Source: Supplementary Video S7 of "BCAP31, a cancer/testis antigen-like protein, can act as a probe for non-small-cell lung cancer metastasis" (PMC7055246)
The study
The authors lower or raise BCAP31, an endoplasmic reticulum membrane protein, in cultured human lung cancer lines (A549, PLA-801D, GLC-82) and compare cell behaviour and shape with matched controls.

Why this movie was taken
It is one of 23 live recordings, one per cell line or transfection group. By the supplement's order, S7 is group ALS: A549 cells stably transfected by lentivirus to reduce BCAP31; its control, ALN, is a separate movie. Cells are unlabelled and imaged by digital holographic microscopy (HoloMonitor M4, 635 nm laser). Single panel, apparently a tilted 3D view. Grey level follows the printed bar, 0 to 13 µm (brighter is higher), probably optical thickness; there is no fluorescent marker. Printed horizontal scale 0 to 200 µm. The methods state imaging every 15 min for 96 h; no clock is printed, and whether the movie covers the whole period is unsure.

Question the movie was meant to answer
How do A549 cells with reduced BCAP31 behave over time, in position, area and thickness?

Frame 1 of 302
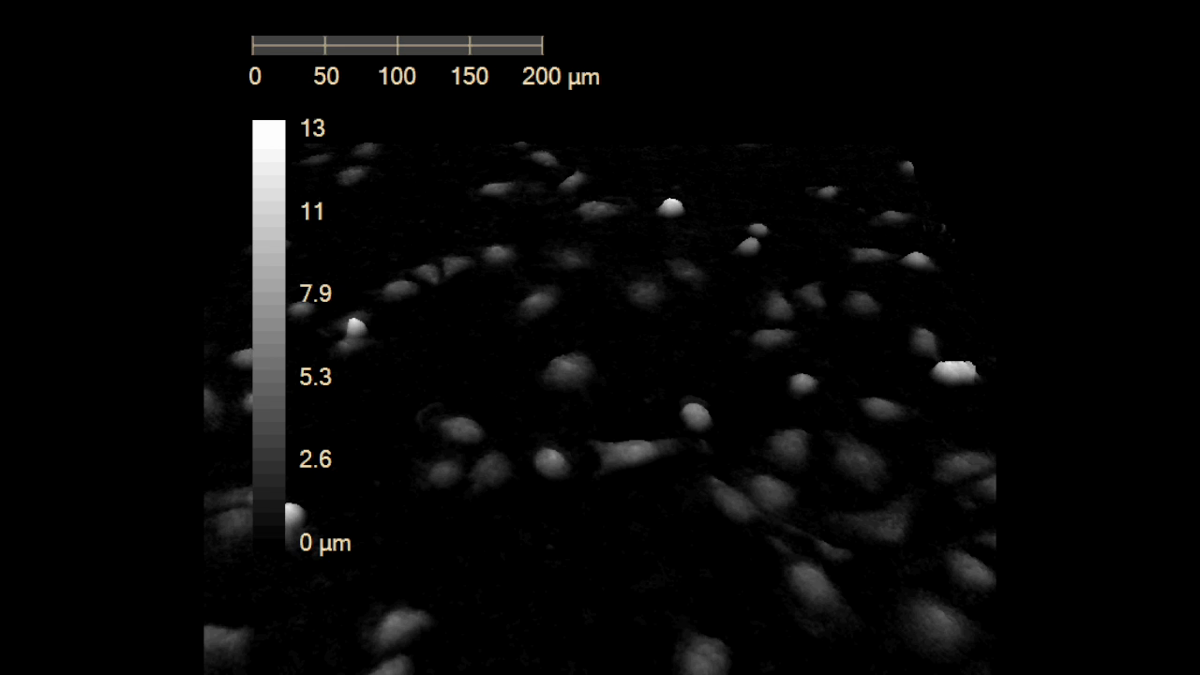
These are A549 cells, a human lung adenocarcinoma line, growing attached to a dish with their BCAP31 stably lowered. BCAP31 sits in the endoplasmic reticulum membrane, where other work shows that it helps sort newly made membrane proteins for export or degradation and takes part in ER–mitochondria death signalling. Lowering it could therefore alter adhesion, migration, growth or survival. Contrast comes from the light delay each cell imposes, so brightness reflects thickness together with how dense the contents are. An adherent cell spreads by pushing actin-driven protrusions over its adhesions, which thins it, and it rounds up and thickens when it divides or loses its grip.

The population is now sparse, with most cells separate and plenty of free surface to migrate and divide into. Most are attached and moderately spread, with a dim, low body thickest at the centre, probably over the nucleus. Shape varies: one cell is stretched, broad at one end and tapering at the other, and others nearby extend thin processes, suggesting polarised, possibly migrating cells. A few are compact and much brighter, near the top of the scale; they may be in mitosis, loosely attached or dying, which one frame cannot decide. Any effect of BCAP31 loss needs the ALN control.

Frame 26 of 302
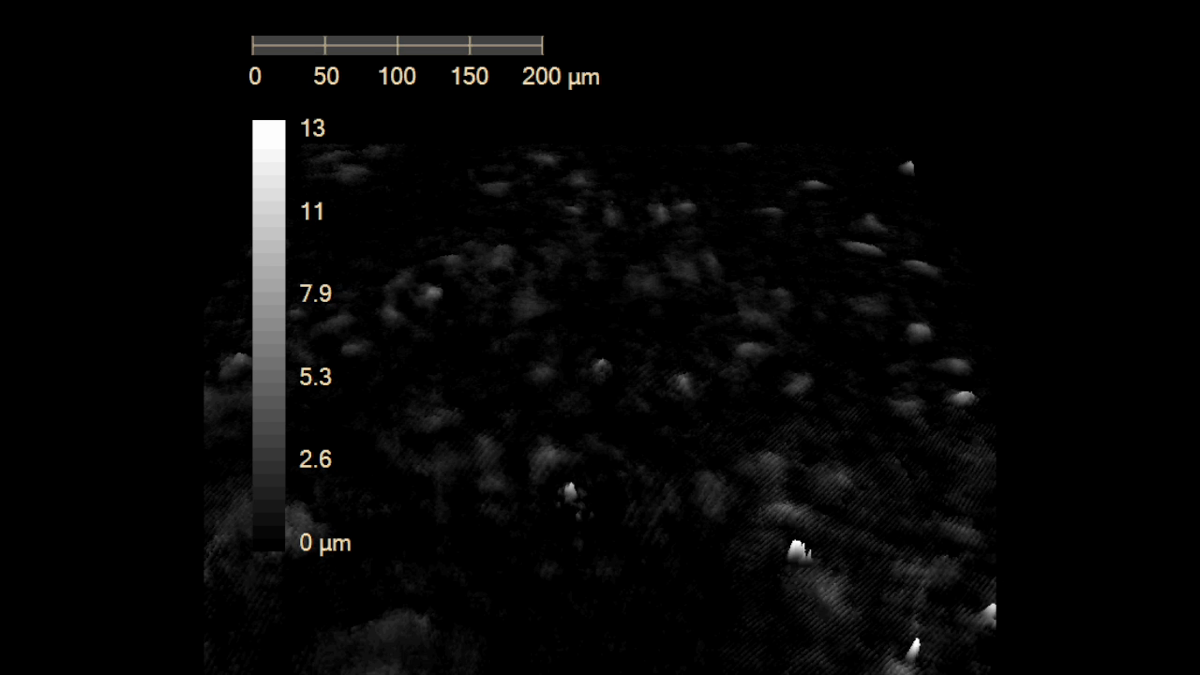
The population is proliferating, and several cells complete division in this interval. The stretched cell retracts its ends and rounds into a tall dome, about 12 µm on the printed scale, then splits into two thick daughters. A broad, spread cell nearby does the same sooner, and its daughters dim, probably as they begin to respread; a third, toward the back, also rounds and divides. Such rounding usually reflects adhesion disassembly and cortical actomyosin tension, which make room for the spindle before cytokinesis. This settles part of the earlier question: at least two of the initially bright cells, one compact and one elongated, became pairs, so they were probably mitotic rather than dying.

Each recorded image is held for six frames, so the stretched cell was a full dome in only two successive images before it split, and the broad cell in one. Rounding therefore passes quickly into cytokinesis here, with no sign of slow mitosis. Other cells mostly shift position and reshape modestly.

The abrupt fading across the field now, with stripes and jagged peaks, is probably failed focus or hologram reconstruction, not collective flattening or death.

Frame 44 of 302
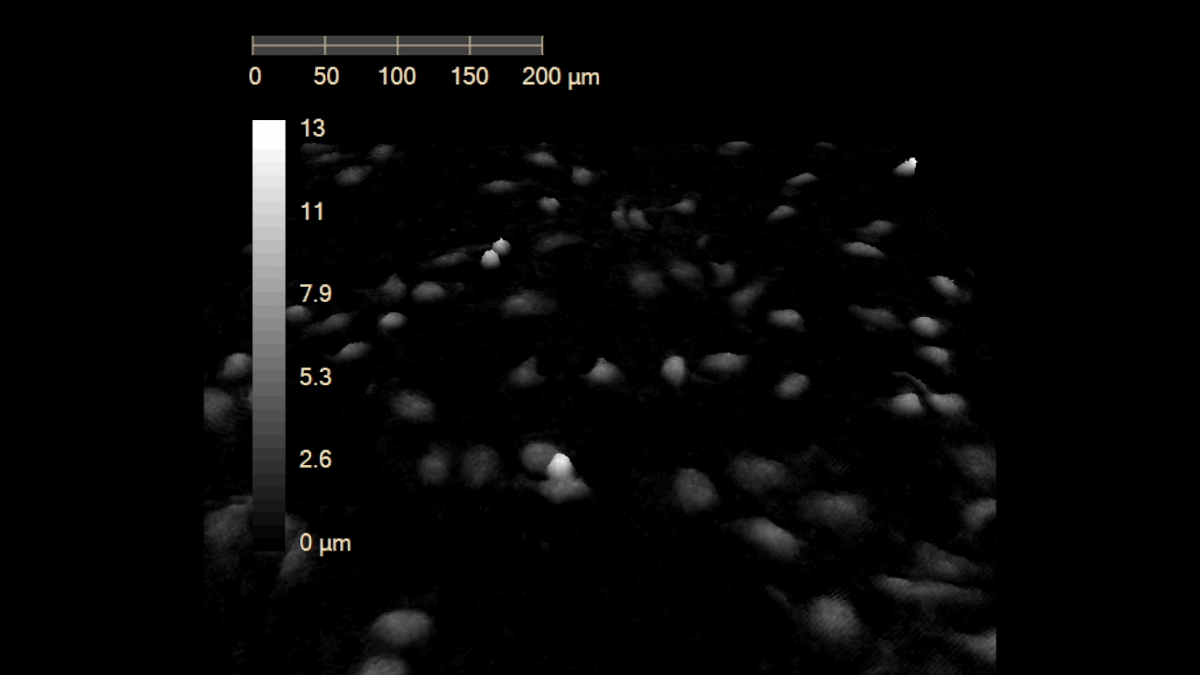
The population has stayed alive and attached: with the signal recovered, cells are again discrete, smooth mounds with gaps between them. That supports reading the earlier fading as failed imaging, since real mass flattening or death would not reverse this cleanly.

Division probably continues. In the back left of the field, a thick spot appeared during the poor period, and two compact, bright, touching bodies now sit there. They are probably fresh daughters not yet respread, although the split itself was obscured. Toward the front right, the jagged peaks have gone; the cells there are broad and low, as they were just before the failure, so those peaks were probably reconstruction errors and not rounded cells.

The stretched cell's two daughters are no longer where they were born. Beside a cell that has sat at the front centre from the start there are now two more bodies, one tall and one flat. They are probably those daughters, shifted against their neighbour during the obscured period, with the tall one still rounded after mitosis. A lone compact cell at the far right could be mitotic or loosely attached.

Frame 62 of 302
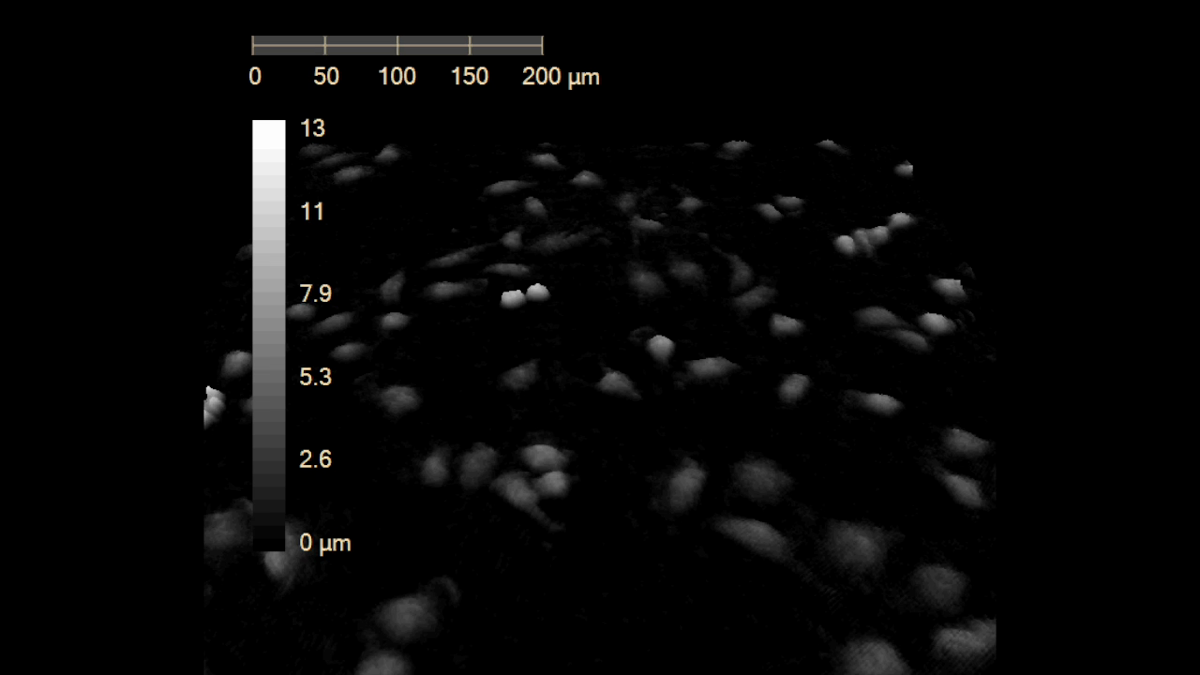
The population keeps proliferating, and one cell goes through almost the whole division sequence. A broad, flat cell in the left-central part of the field contracts into a thick oval, then becomes two bright, touching domes, as expected when actomyosin rounding is followed by cytokinesis. The earlier pair just behind it has separated, dimmed and begun to lengthen. This strengthens the view that they were daughters, now probably rebuilding adhesions and respreading.

At the back right, a cell thickens beside a dimmer neighbour, and about four small mounds now form a row there; one or both probably divided, though overlap makes the count uncertain. The tall cell in the front cluster stayed thick, then lowered. Three bodies remain there, which fits one older resident and the stretched cell's two daughters, the tall one respreading late, although a hidden daughter is possible.

The cells are also motile: two neighbours at the right, one with a long curved process, part, and that process is no longer visible. The brief mid-interval fading again reversed, consistent with an imaging failure.

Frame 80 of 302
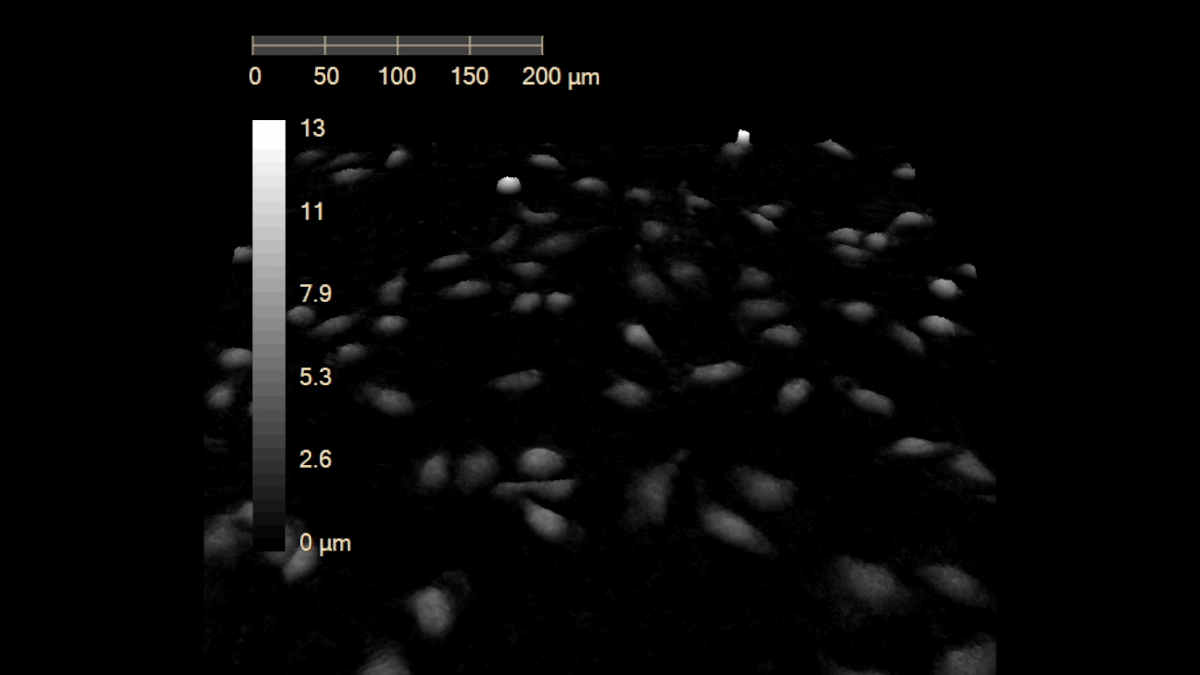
The newest daughter cells are leaving mitotic shape. The two thick domes in the left-central area drop sharply early in the interval and are now low mounds, still side by side, as expected when cortical tension relaxes and adhesions re-form. The row of four at the back right has opened into four distinct bodies, which supports at least one division there.

Another cell, at the back left, changes from low and elongated to a compact, very thick dome late in the interval, so it is probably entering mitosis. A bright peak at the far edge is too marginal to interpret.

Other cells mainly remodel and crawl. In the front cluster, the compact cell flattens and stretches between its neighbours; three bodies persist, so a hidden daughter now seems less likely. The central compact cell lengthens without dividing, its thick end pointing the way it moves and a thin tail behind, suggesting actin-driven polarised migration.

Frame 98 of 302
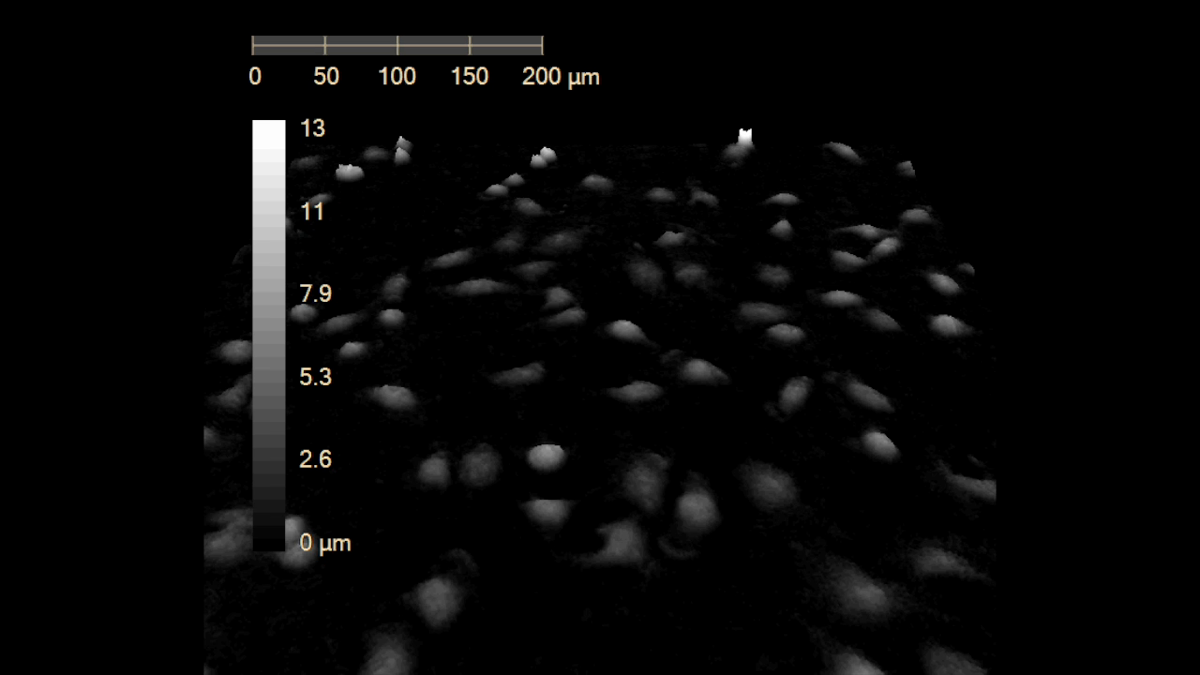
The population keeps dividing, with a cluster of mitoses at the back left. The very thick dome there splits early into two touching bodies that then dim and lower, confirming that it was mitotic and suggesting prompt respreading. A low neighbour just behind it rounds up in the middle of the interval and is two bright bodies by the end. A third cell, near the back edge, thickens and now looks paired, less certainly because the view is so oblique. Another has just become compact and bright, so it may be next.

Nearer the front, the three-cell cluster disperses. One cell crawls out into free space and broadens, as expected if adhesions to its neighbours are weak; the rear one becomes rounder and thicker, possibly before mitosis. A long cell nearby draws in its tail and compacts as it moves. The central migrating cell shortens, puts out a small process on its leading side, then lengthens again without dividing, consistent with repeated protrusion and contraction.

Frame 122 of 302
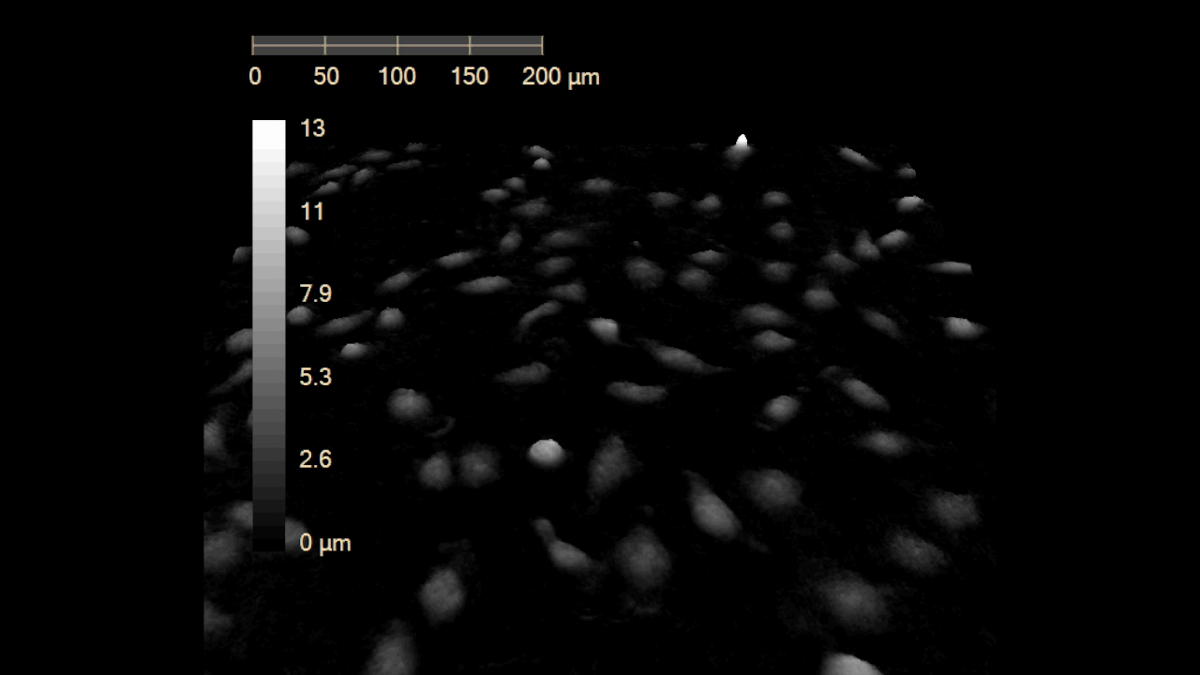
The back-left burst of division is finishing. The compact cell flagged earlier splits into two bright, touching bodies early in the interval, so it was mitotic. Both then lower quickly, as do the neighbouring pairs, leaving a scatter of low, mostly elongated cells, as expected if the daughters rebuild adhesions and spread.

The rear cell of the dispersed front cluster behaves differently. It stays a compact oval mound throughout without splitting, and it thickens only from about 7.5 to 8.5 µm on the printed scale, well short of the roughly 12 µm dome that the stretched cell made at mitosis. It has therefore probably contracted without entering mitosis. Other work shows that interphase cells can round when they partly lose adhesion (PMC10165398), but it could also be slowly preparing to divide.

Its former neighbours keep separating, and one draws out a narrow process. The long cell beside them goes from rounded to spindle-shaped. Behind them, a thick cell stretches into a thin body tapered at both ends, while the central migrator keeps its thick end and tail. Such asynchronous stretching and compaction suggests cells crawling individually by protrusion and rear contraction, with little cohesion.

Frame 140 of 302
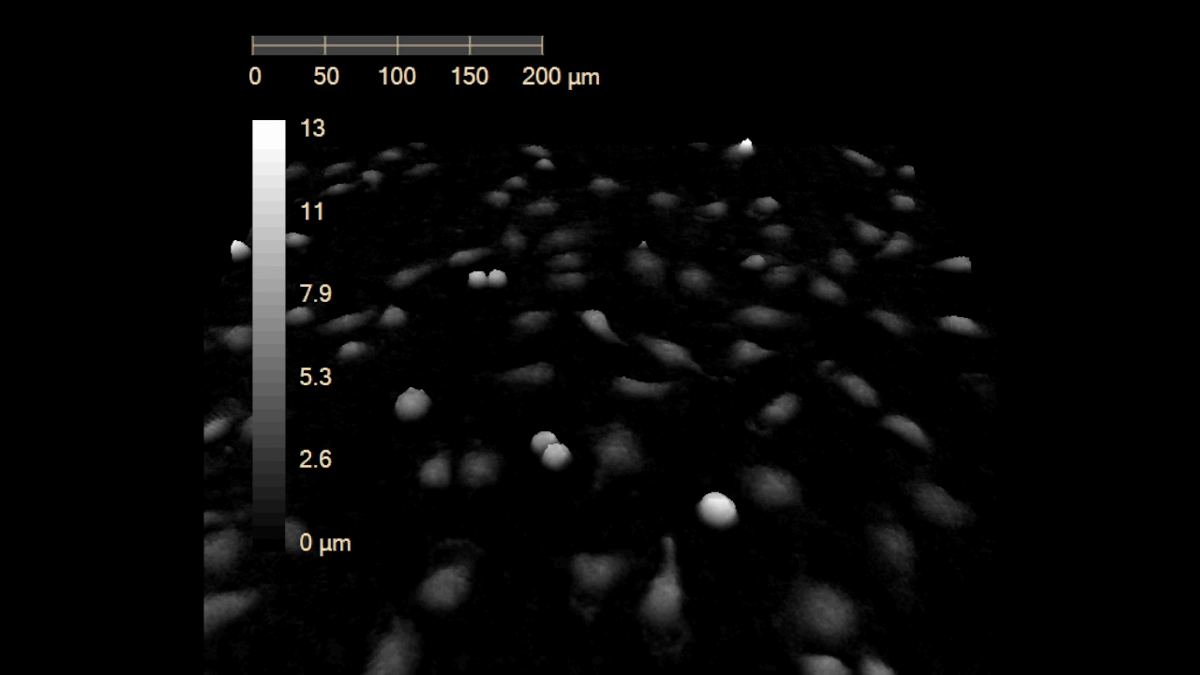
Division has picked up again across the population. The compact oval cell from the dispersed front cluster now changes character: it rises from about 8.5 to nearly 12 µm on the printed scale, becomes circular in outline, and splits into two similar, touching domes at the end of the interval. Full mitotic rounding thus lasted only two recorded images, as in the stretched cell earlier. Its long compact phase was probably spent before mitosis, perhaps weakly spread, although without chromatin labelling an early mitotic delay cannot be excluded.

An elongated cell at the back left thickens, rounds and divides within this one interval. At the front edge, a thick cell also becomes two bodies, probably daughters.

More cells may follow. The long cell that had become spindle-shaped abruptly retracts both ends into a very thick dome, and a left-central cell rounds more modestly. Meanwhile a broad front cell narrows, with a long tail behind a wider, thin-fringed front, consistent with polarised crawling while others divide.

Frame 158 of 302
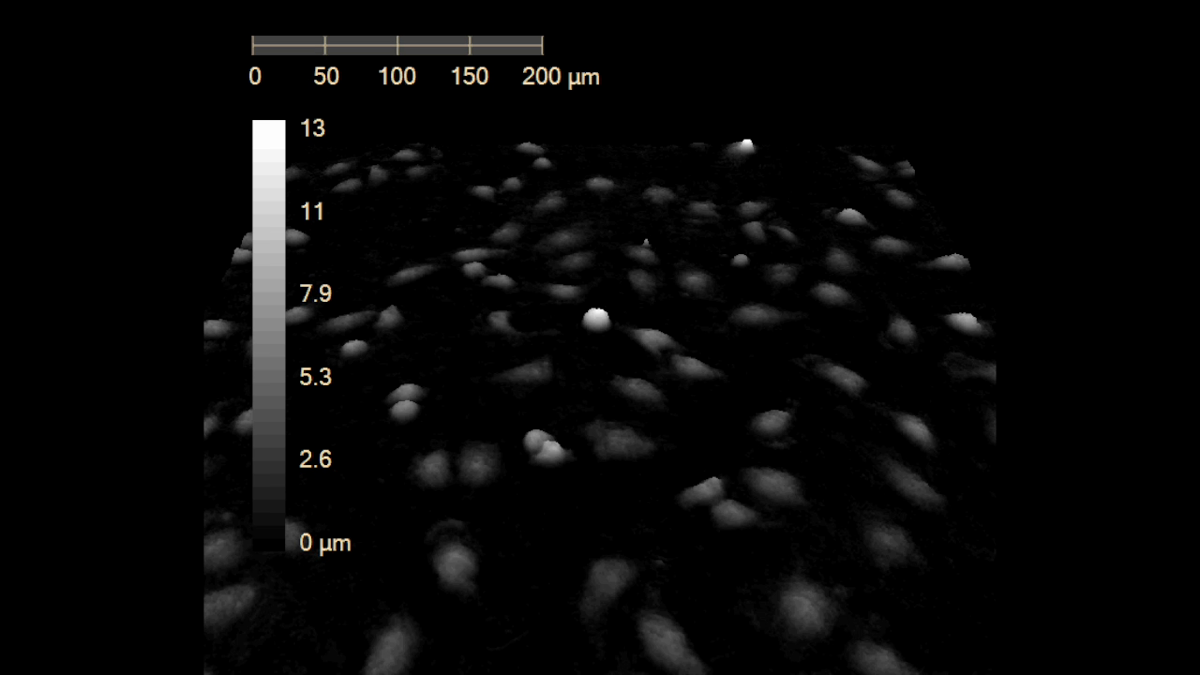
The wave of division continues, and both cells flagged as likely to divide do so. The very thick dome that had retracted its ends splits early, and its daughters then lower and draw out edges, consistent with rebuilding adhesions. The left-central cell thickens further before splitting, so its modest rounding was an early stage of mitotic entry. Farther back, a low, spread cell rounds, divides and flattens within the interval.

The central cell with a thick end and tail, probably the migrator followed earlier, loses its tail and becomes a tall dome. It has probably switched from crawling to mitosis, though no split is visible yet.

Behind and to the right of it, a small cell that had been crawling steadily pulls in to about half its projected area and stops, as a lower body beside it crawls away. The two may have parted in an unequal or little-rounded division, or a thin cell may have been hidden beneath; shrinkage of a failing cell is also possible.

The front-centre daughters, born at the end of the last interval, remain compact and touching with only a slight fringe, while the pair born just after them has already spread. Weak adhesion or persistent cortical tension could explain the difference. The tailed front cell pulls in its tail and advances, supporting rear contraction during crawling.

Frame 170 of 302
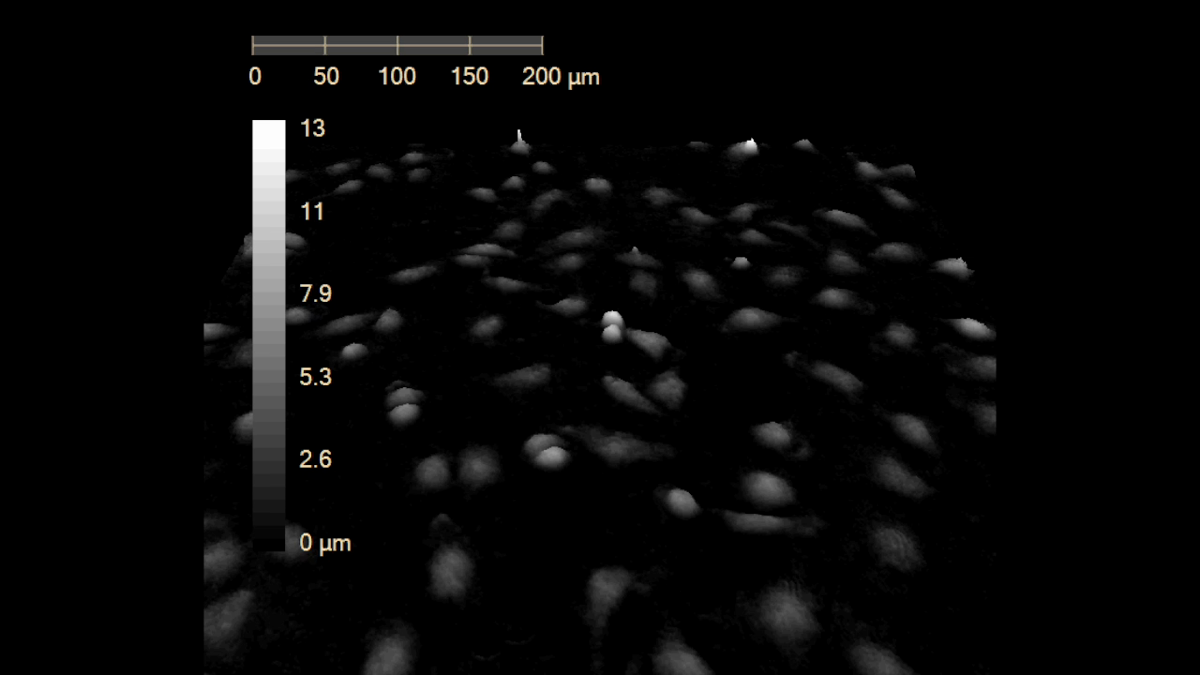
The central dome completes the switch from crawling to division, splitting by mid-interval into two similar, bright, touching daughters. This confirms that its tail retraction and rounding were mitotic entry. They stay tall through the end, so respreading has barely begun.

The pair at the front right, probably the daughters of the cell that had abruptly retracted its ends, now behave unlike each other. One draws in its edges and becomes compact and brighter, while the other stretches into a low spindle and moves away. Having already spread, the compact one has probably contracted or weakened its adhesions; a new mitosis so soon would be surprising.

The front-centre daughters still touch and remain thick, but so does the left-central pair, so delayed respreading is not confined to one lineage. Without ALN, it cannot be tied to BCAP31. Elsewhere, the broad cell beside the front-centre daughters draws out into a thin, two-ended spindle, consistent with ongoing protrusion and remodelling between divisions.

